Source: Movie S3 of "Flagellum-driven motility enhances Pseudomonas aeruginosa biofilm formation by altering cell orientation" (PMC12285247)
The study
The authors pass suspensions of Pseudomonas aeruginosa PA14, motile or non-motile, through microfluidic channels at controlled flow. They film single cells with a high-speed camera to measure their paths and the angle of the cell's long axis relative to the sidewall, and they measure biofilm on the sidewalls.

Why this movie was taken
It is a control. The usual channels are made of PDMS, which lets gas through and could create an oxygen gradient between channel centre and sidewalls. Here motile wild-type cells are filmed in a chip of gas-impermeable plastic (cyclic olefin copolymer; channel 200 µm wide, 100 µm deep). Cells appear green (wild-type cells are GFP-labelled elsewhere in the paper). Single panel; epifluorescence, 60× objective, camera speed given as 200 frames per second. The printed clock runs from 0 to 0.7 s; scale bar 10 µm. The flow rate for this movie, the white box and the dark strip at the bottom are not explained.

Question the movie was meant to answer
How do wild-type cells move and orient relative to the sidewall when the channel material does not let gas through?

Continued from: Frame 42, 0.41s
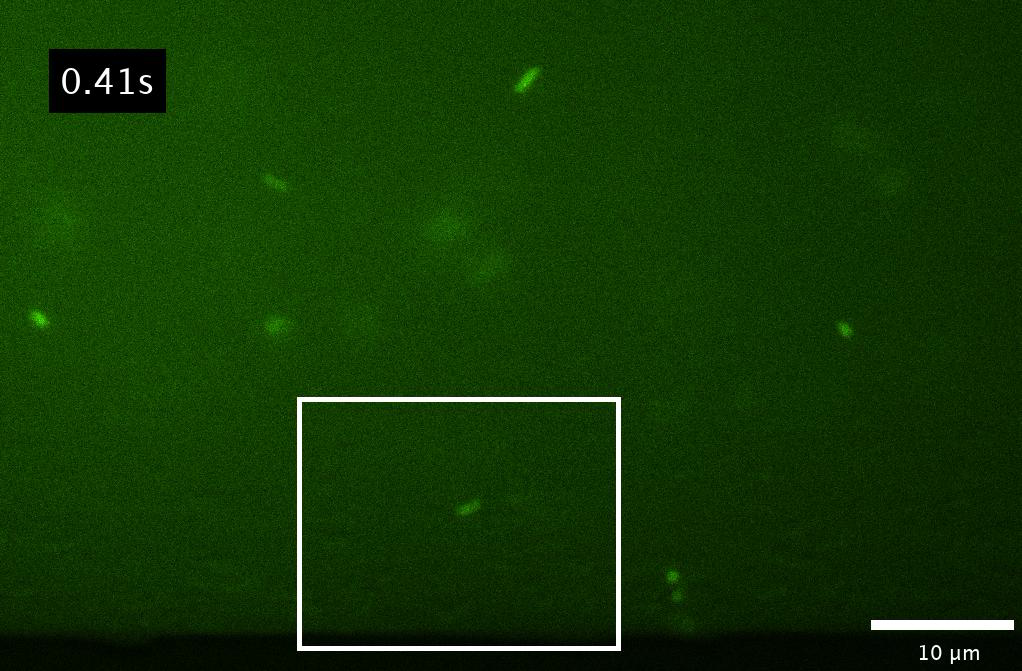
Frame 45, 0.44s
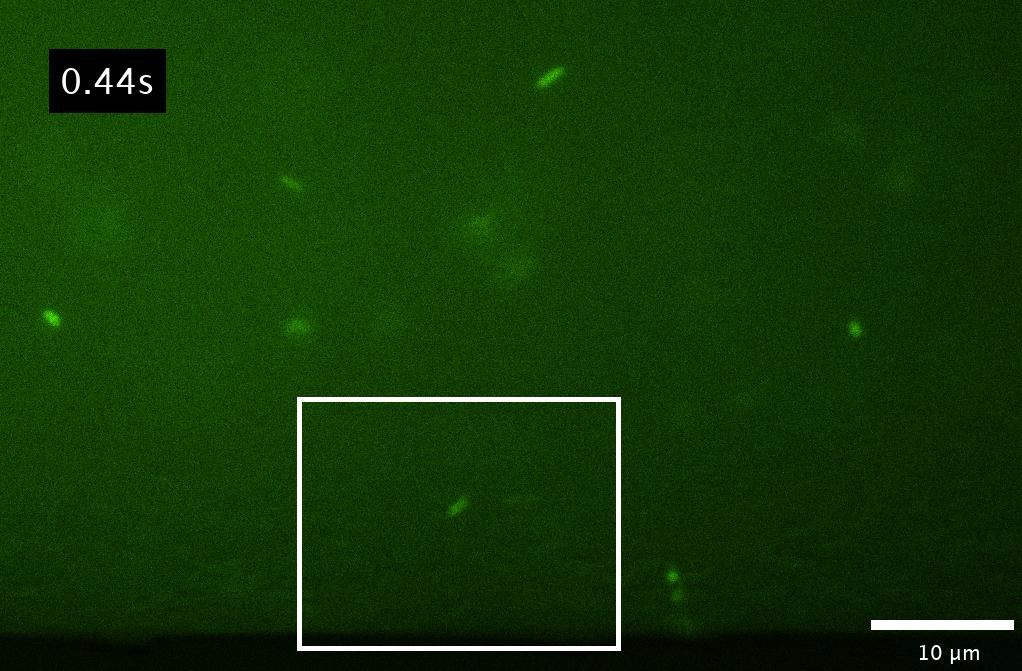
The boxed swimmer's approach to the sidewall is interrupted: it gains only about 0.7 µm upstream in 0.03 s, virtually stalls in the last 0.01 s, and remains about 9 µm out with no measurable wallward progress. Its body meanwhile tips from about 25° to 60°, then back to about 45°. Turning the leading end toward the wall should give up upstream thrust for wallward thrust, yet the cell does not move wallward, so a heading change alone cannot explain the stall. A brief motor pause or the start of a reversal is possible, as is tilting in depth; a large wobble could add to the steepening.

A faint, blurred, nearly wall-parallel rod at about the same distance from the wall holds its place almost exactly, shifting only 0.1–0.2 µm. It may be swimming just fast enough to balance the current, or lie in a slow layer at another depth, so it cannot gauge the flow the swimmer meets. Farther out, the brightest rod rides 1.6 µm downstream and resumes turning in the shear sense, from about 45° to 35°. Blurred cells cover about 1.5–2.8 µm and sharper rods nearer the wall only 0.8–0.9 µm. The attached spots stay fixed.

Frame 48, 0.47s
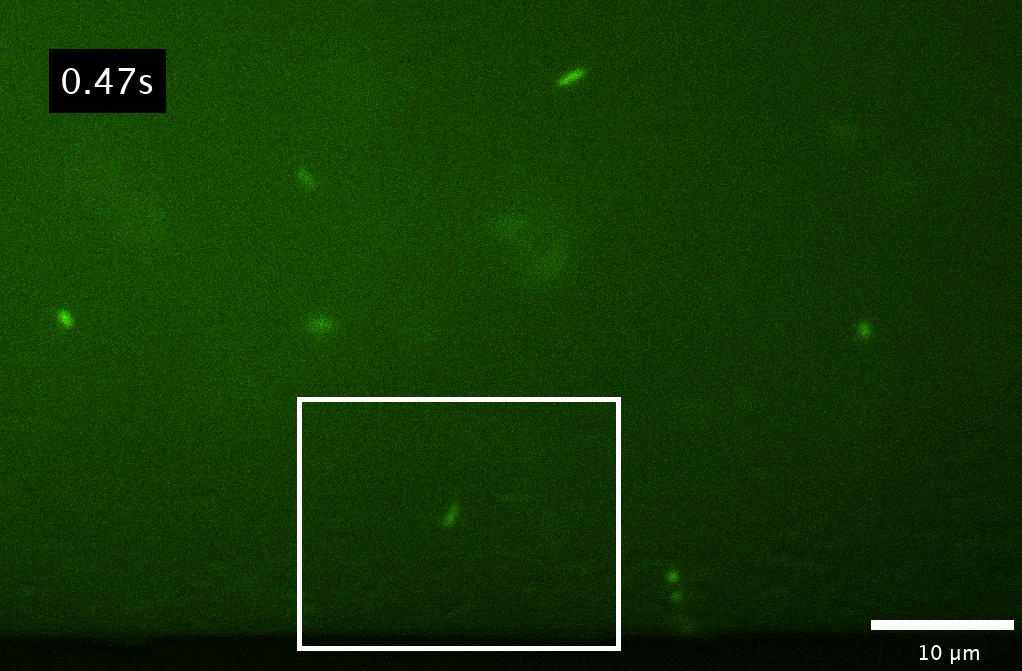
The boxed swimmer resumes its approach to the sidewall, so the earlier stall was brief and a lasting reversal now looks unlikely. In about 0.03 s it moves roughly 0.65 µm wallward and 0.5 µm upstream, ending about 8.4 µm out. Its path slopes some 50–55°, and its body, rocking between about 40° and 70°, is centred near that line. The heading has therefore steepened along with the path, as expected when the flagellum propels a cell lengthwise. With more thrust directed at the wall, less is left to oppose the current, which probably helps explain the slower upstream progress. The turn still runs against the expected sidewall shear sense, so shear alone cannot account for it.

Farther out, cells remain mainly carried by the flow. The brightest rod drifts about 1.4 µm downstream and flattens slightly. The second rod, still about 32 µm out, starts a new turn, steepening from about 30° to 50°. This time it turns with the sidewall shear, opposite to its own large early rotation at the same distance from the wall. A steady sidewall shear cannot turn one cell both ways, so active reorientation or tilting in depth is a better guess. The attached spots stay fixed.

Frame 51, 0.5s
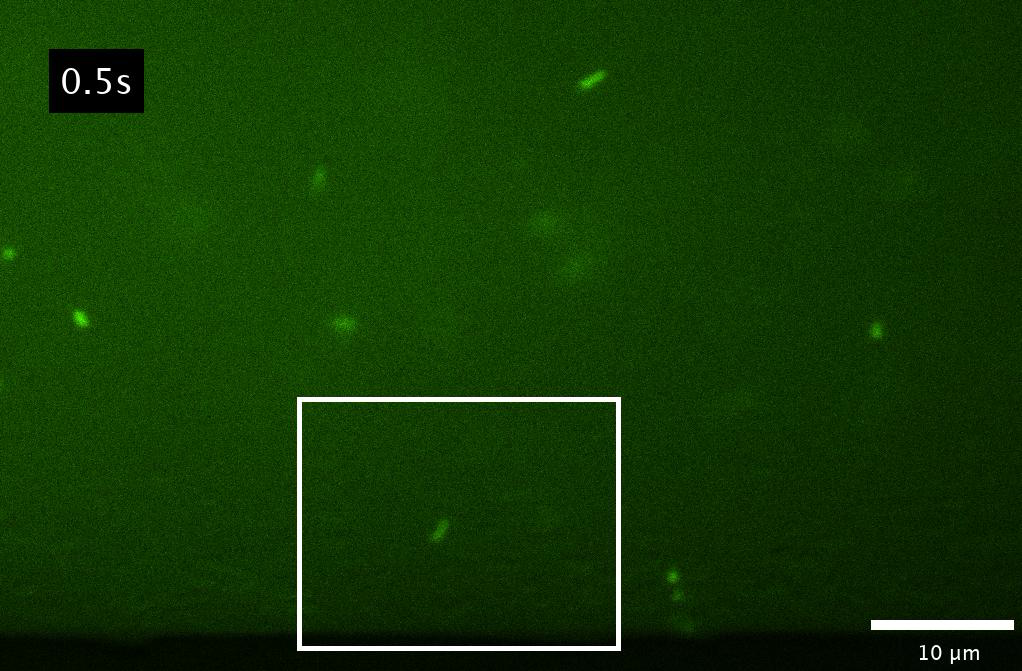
The boxed swimmer continues its approach to the sidewall, now at a steadier pace. Over about 0.03 s it moves roughly 1 µm wallward and 0.8 µm upstream, ending about 7.4 µm out. Wallward progress is similar in each 0.01 s step, with no sign of the earlier stall. Its path still slopes 50–55°, while its body rocks from about 60° to 40° and back to 55–60°, so wobble continues without a lasting change in heading. Its net speed, about 40 µm/s, fits sustained flagellar propulsion across streamlines, although it has not reached the wall.

Farther out, cells are still carried along the wall. The second rod drifts 0.9 µm downstream while swinging some 50° through perpendicular, continuing its reversed rotation. It stays fairly long in outline throughout, so this is probably a real turn rather than only a tilt toward end-on, and it is much too fast for sidewall shear; active reorientation is likely, though shear across the depth may contribute. The brightest rod holds near 30° over 1.5 µm, and another cell enters from upstream. The attached spots stay fixed.

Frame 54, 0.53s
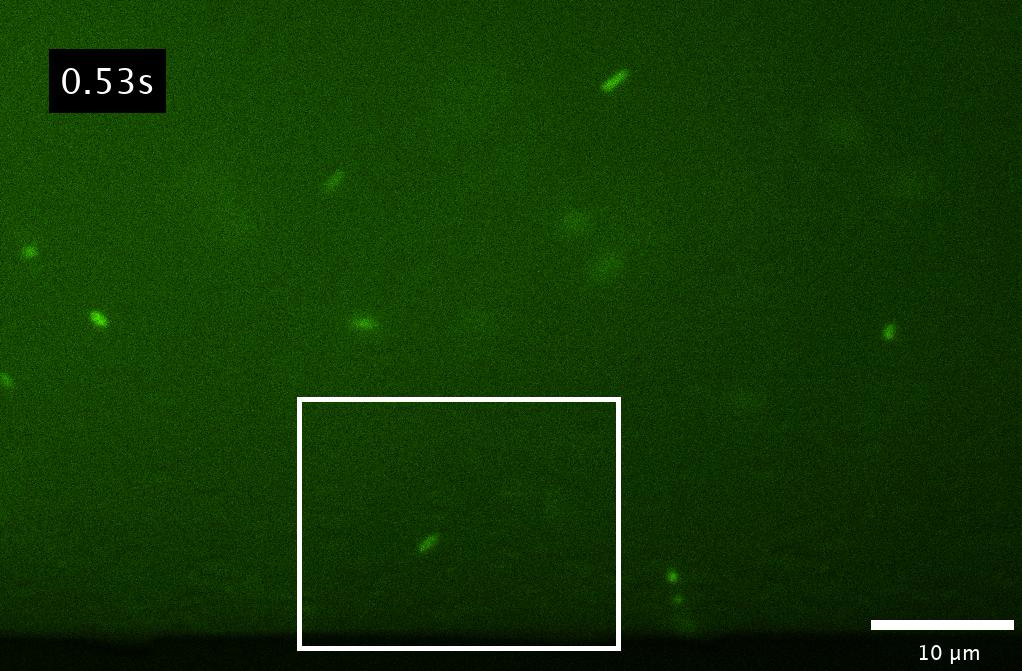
The boxed swimmer keeps swimming toward the sidewall at an almost unchanged pace. In 0.03 s it moves about 0.85 µm wallward and 0.8 µm upstream, ending some 6.5 µm out. Its path slopes 45–50°, and its body alternates between about 40° and 65° around that line, so the wobble barely disturbs the average heading. Net speed remains near 40 µm/s. The wallward component is the steady part, at about 0.3 µm per 0.01 s, so this still looks like sustained flagellar propulsion. The cell has nearly halved its distance from the wall since its early upstream run, but contact is not yet visible.

A faint, blurred cell behind it, also inside the box, crosses streamlines the other way: it has moved about 0.9 µm away from the wall since 0.47 s, to some 8.8 µm out, while hardly drifting downstream. Its outline lies roughly across the flow, so it too is probably swimming. Farther out, the second rod continues its turn in the shear sense, flattening from about 75° to 50°. A rod about 22 µm out turns the other way by roughly 15°, and the brightest rod steepens slightly; these small turns could be thermal. The attached spots stay fixed.

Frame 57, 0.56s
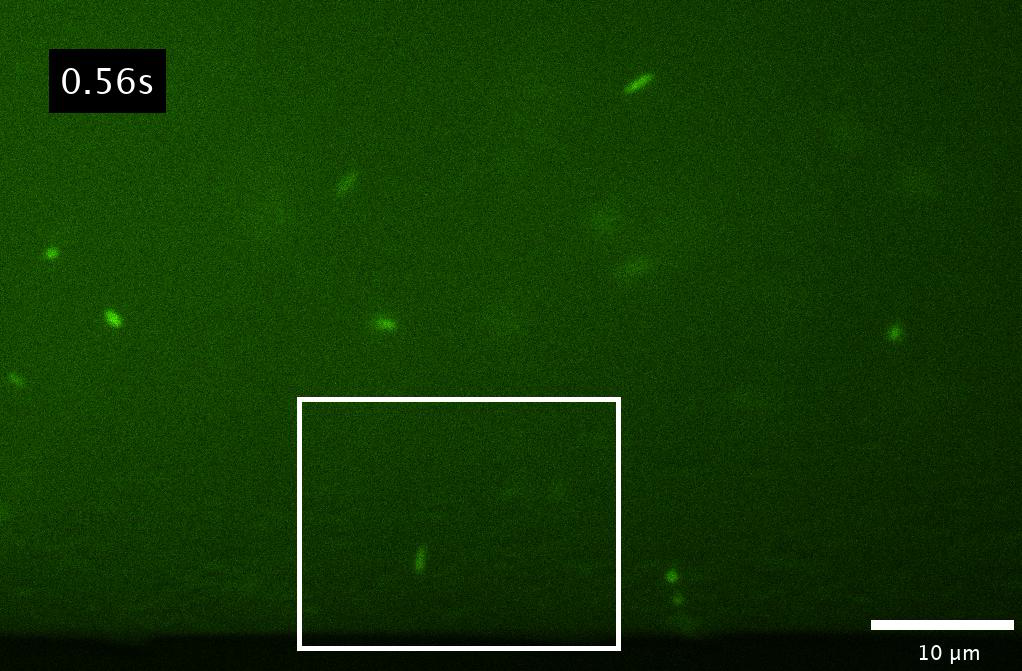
The boxed swimmer steers more directly at the sidewall and closes on it faster. In 0.03 s it moves about 1.2 µm wallward but only 0.6 µm upstream, ending some 5.3 µm out. Its path steepens from 45–50° to about 65°. Its body alternates between steeper and shallower tilts, roughly 45°, 70°, 55° and 80°, so both extremes shift toward perpendicular while the wobble persists. Net speed stays near 40–45 µm/s, so the flagellum is probably redirecting similar thrust from opposing the flow to crossing it. The turn still runs against the expected sidewall shear sense, making active steering a better guess, although wall hydrodynamics could begin to contribute this close. Contact is not yet visible.

The faint cell heading the other way gains about 0.9 µm away from the wall, near 30 µm/s, ending some 9.7 µm out, so two cells a few micrometres apart swim across the flow in opposite directions. Farther out, three cells about 21–22 µm from the wall drift roughly 0.4, 1.1 and 1.5 µm, again pointing to differences in depth, swimming or both. The brightest rod flattens slightly over 1.6 µm. The attached spots stay fixed.

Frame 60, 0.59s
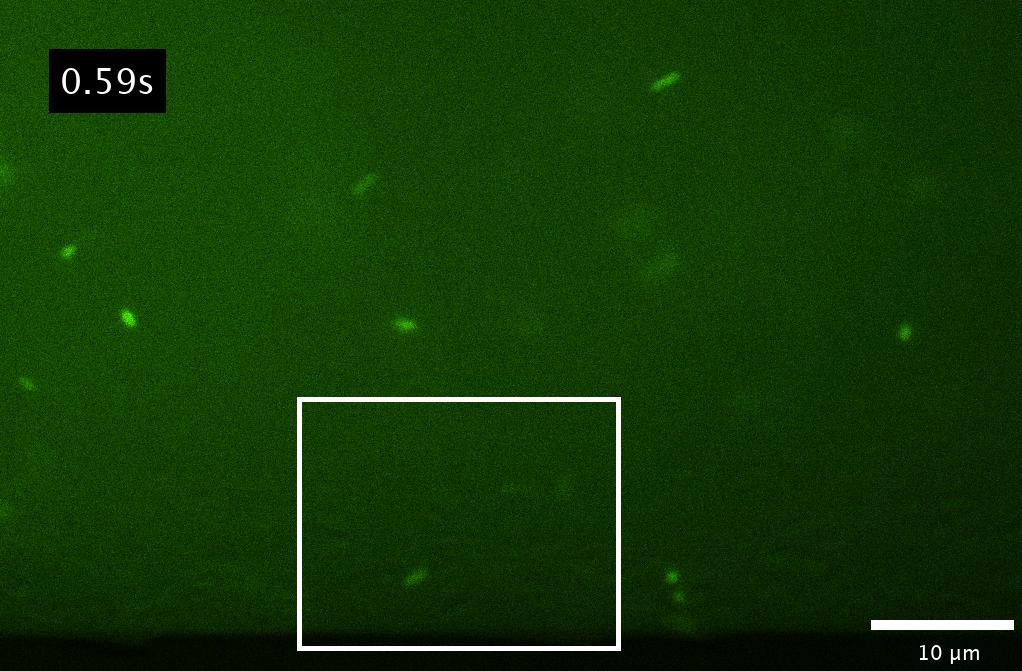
The boxed swimmer now heads almost straight at the sidewall, moving about 1.2 µm closer in 0.03 s and gaining only about 0.3 µm upstream, with nearly all of that gain in the last step. It ends roughly 4 µm out. Its path averages about 75°, while its body swings from about 80° to 50°, back to 75°, then down to about 35°. The body is therefore shallower on average than the path. This partly revives my earlier idea that the current cancels upstream thrust while leaving wallward thrust, although four samples of a wobbling cell remain weak evidence. The last shallow tilt could be a large wobble or the start of a turn along the wall. Contact is not yet visible.

The faint outward-moving cell reaches about 10.2 µm from the wall while also starting to drift downstream. A faint rod about 18 µm out moves 0.8–0.9 µm downstream and perhaps 0.3 µm wallward. That path, near 20°, is shallower than its body, tilted about 40° with the downstream end toward the wall, as expected if flow adds to slow swimming along the axis. The brightest rod rides 1.9 µm downstream without clearly turning, and the attached spots stay fixed.

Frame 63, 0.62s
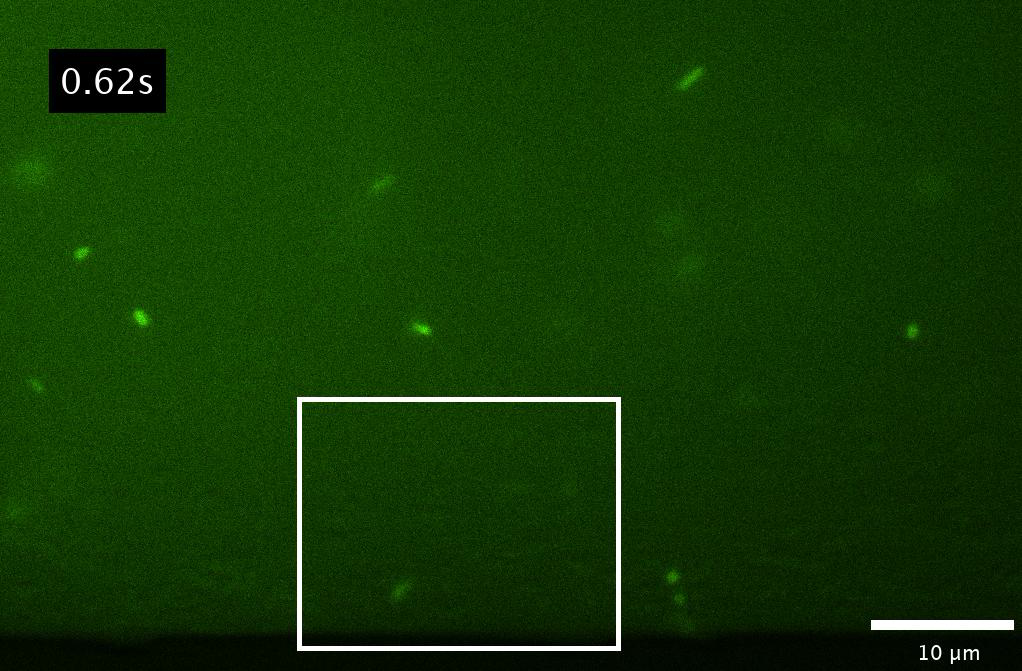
The boxed swimmer comes within about 3 µm of the sidewall, roughly one to two body lengths, but no longer heads almost straight at it. In 0.03 s it moves about 0.9 µm wallward and 1 µm upstream, so its path flattens from about 75° to 45° while net speed stays near 45 µm/s. Its body still rocks, between roughly 35° and 60°, around that new path, so the shallow tilt at 0.59 s was probably partly wobble and partly the start of a turn. This turn, unlike the earlier one, follows the sidewall shear sense but is probably too fast for shear alone. In other swimming bacteria, nearby walls tend to rotate cells parallel to the surface; that or flagellar steering may contribute. Contact is not yet visible.

Farther out, the rods about 22 and 32 µm from the wall turn some 10–15° with the shear while drifting 1.1–1.2 µm, whereas the brightest rod steepens about 10° against it. The attached spots stay fixed.

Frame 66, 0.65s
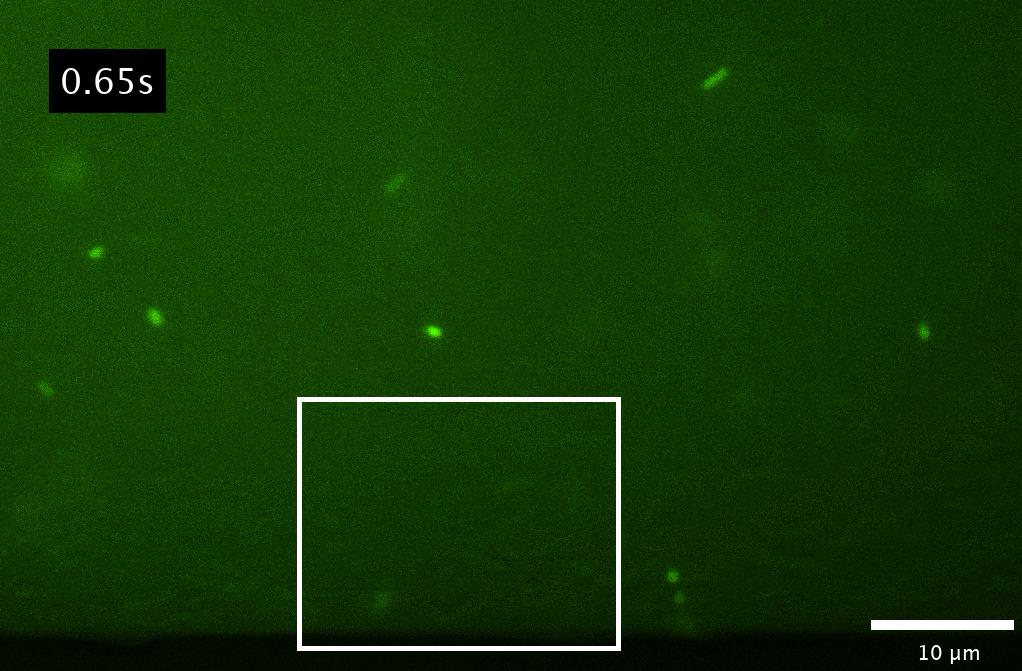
The boxed swimmer keeps closing on the sidewall, but more of its motion now runs upstream along it. In 0.03 s it gains about 1.3 µm against the flow and 0.6 µm wallward, ending about 2.5 µm out. Its path flattens from about 45° to 25–30°, with almost no wallward progress in the last 0.01 s. This extends the turn toward wall-parallel travel; flagellar steering, wall hydrodynamics and shear could all contribute. Net speed stays near 45–50 µm/s, so propulsion has not failed. The cell dims and blurs, probably leaving focus, which makes its body angle uncertain, though it last appears steeper than its path. Contact is not yet visible.

The faint rod about 17 µm out again moves 0.6 µm downstream and 0.2 µm wallward. It has edged steadily wallward since entering view, some 0.7 µm in 0.11 s, with its body still tilted about 45°, steeper than its path. Slow swimming carried along by the flow is therefore likely. The rod about 22 µm out shortens as it brightens, probably tilting in depth, while the second rod steepens 10–15°, undoing its recent turn. The attached spots stay fixed.

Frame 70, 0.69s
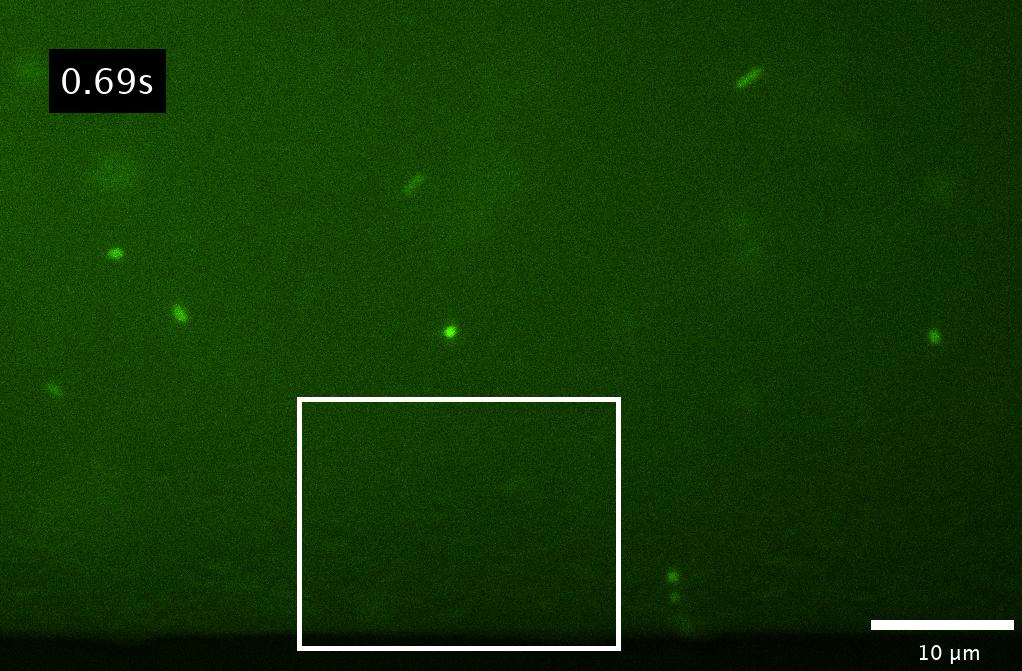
The boxed swimmer's upstream run falters close to the sidewall: over about 0.03 s it moves only about 0.2 µm upstream and perhaps 0.4 µm wallward, ending roughly 2 µm out. It then fades until it can no longer be followed, probably by leaving focus. A turn into depth, hindered swimming near the wall or a motor pause could explain the slowdown; without visible contact, attachment cannot be claimed. Still, this cell travelled from about 13 to 2 µm from the wall by swimming across the flow, without gas-permeable PDMS, although one cell cannot show how common this is.

Farther out, the rod about 22 µm out shrinks to a compact bright spot while drifting 1.1 µm, supporting a tilt toward end-on. A rod about 27 µm out flattens in the shear sense, and one about 21 µm out moves obliquely wallward by about 0.35 µm, possibly swimming. The attached spots show no lasting shift, only small jitter, so nothing here suggests that they are swimming or detaching.

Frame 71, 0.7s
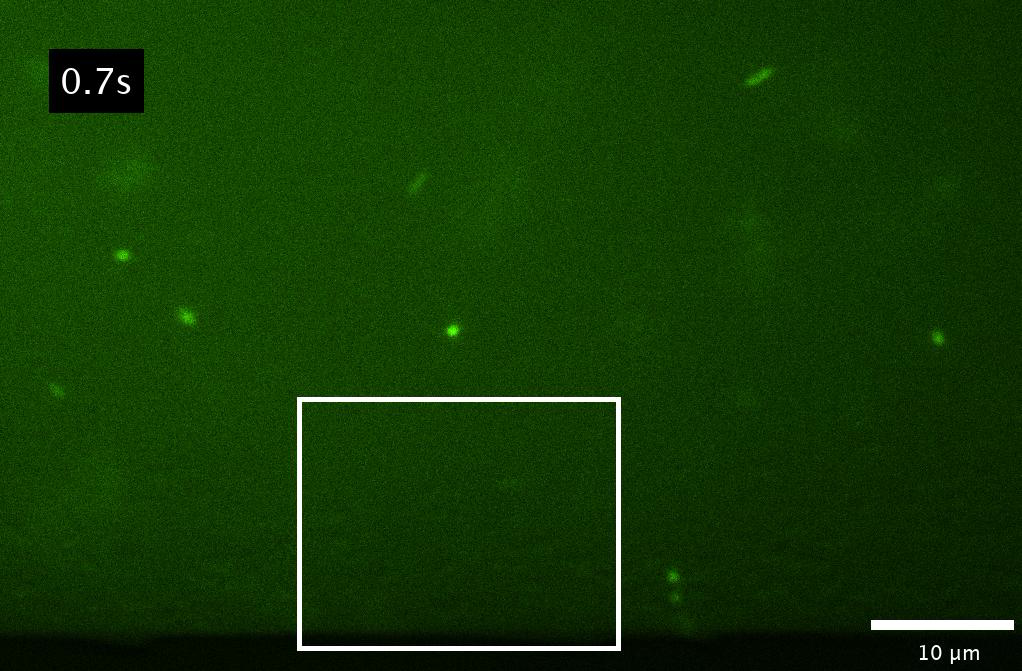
Flow simply carries the suspended cells another short step downstream in this last 0.01 s, and the boxed swimmer does not reappear, so whether it touched the sidewall, turned away in depth or attached stays unresolved. The brightest rod, about 39 µm out, moves roughly 0.7 µm, two rods 22–27 µm out about 0.5 µm, and the compact, probably end-on cell about 21 µm out only 0.2 µm. Cells at nearly the same distance from the wall thus still differ in speed, probably through depth and swimming.

The rod about 22 µm out also shifts perhaps 0.2 µm wallward while flattening and blurring, so it may be swimming or tilting in depth. The attached spots hold still.

Overall, this wild-type cell swam upstream and across streamlines toward a gas-impermeable wall, so oxygen entering through PDMS is not required for such an approach. One cell cannot show a population-wide bias, nor exclude gradients from the cells' own respiration.

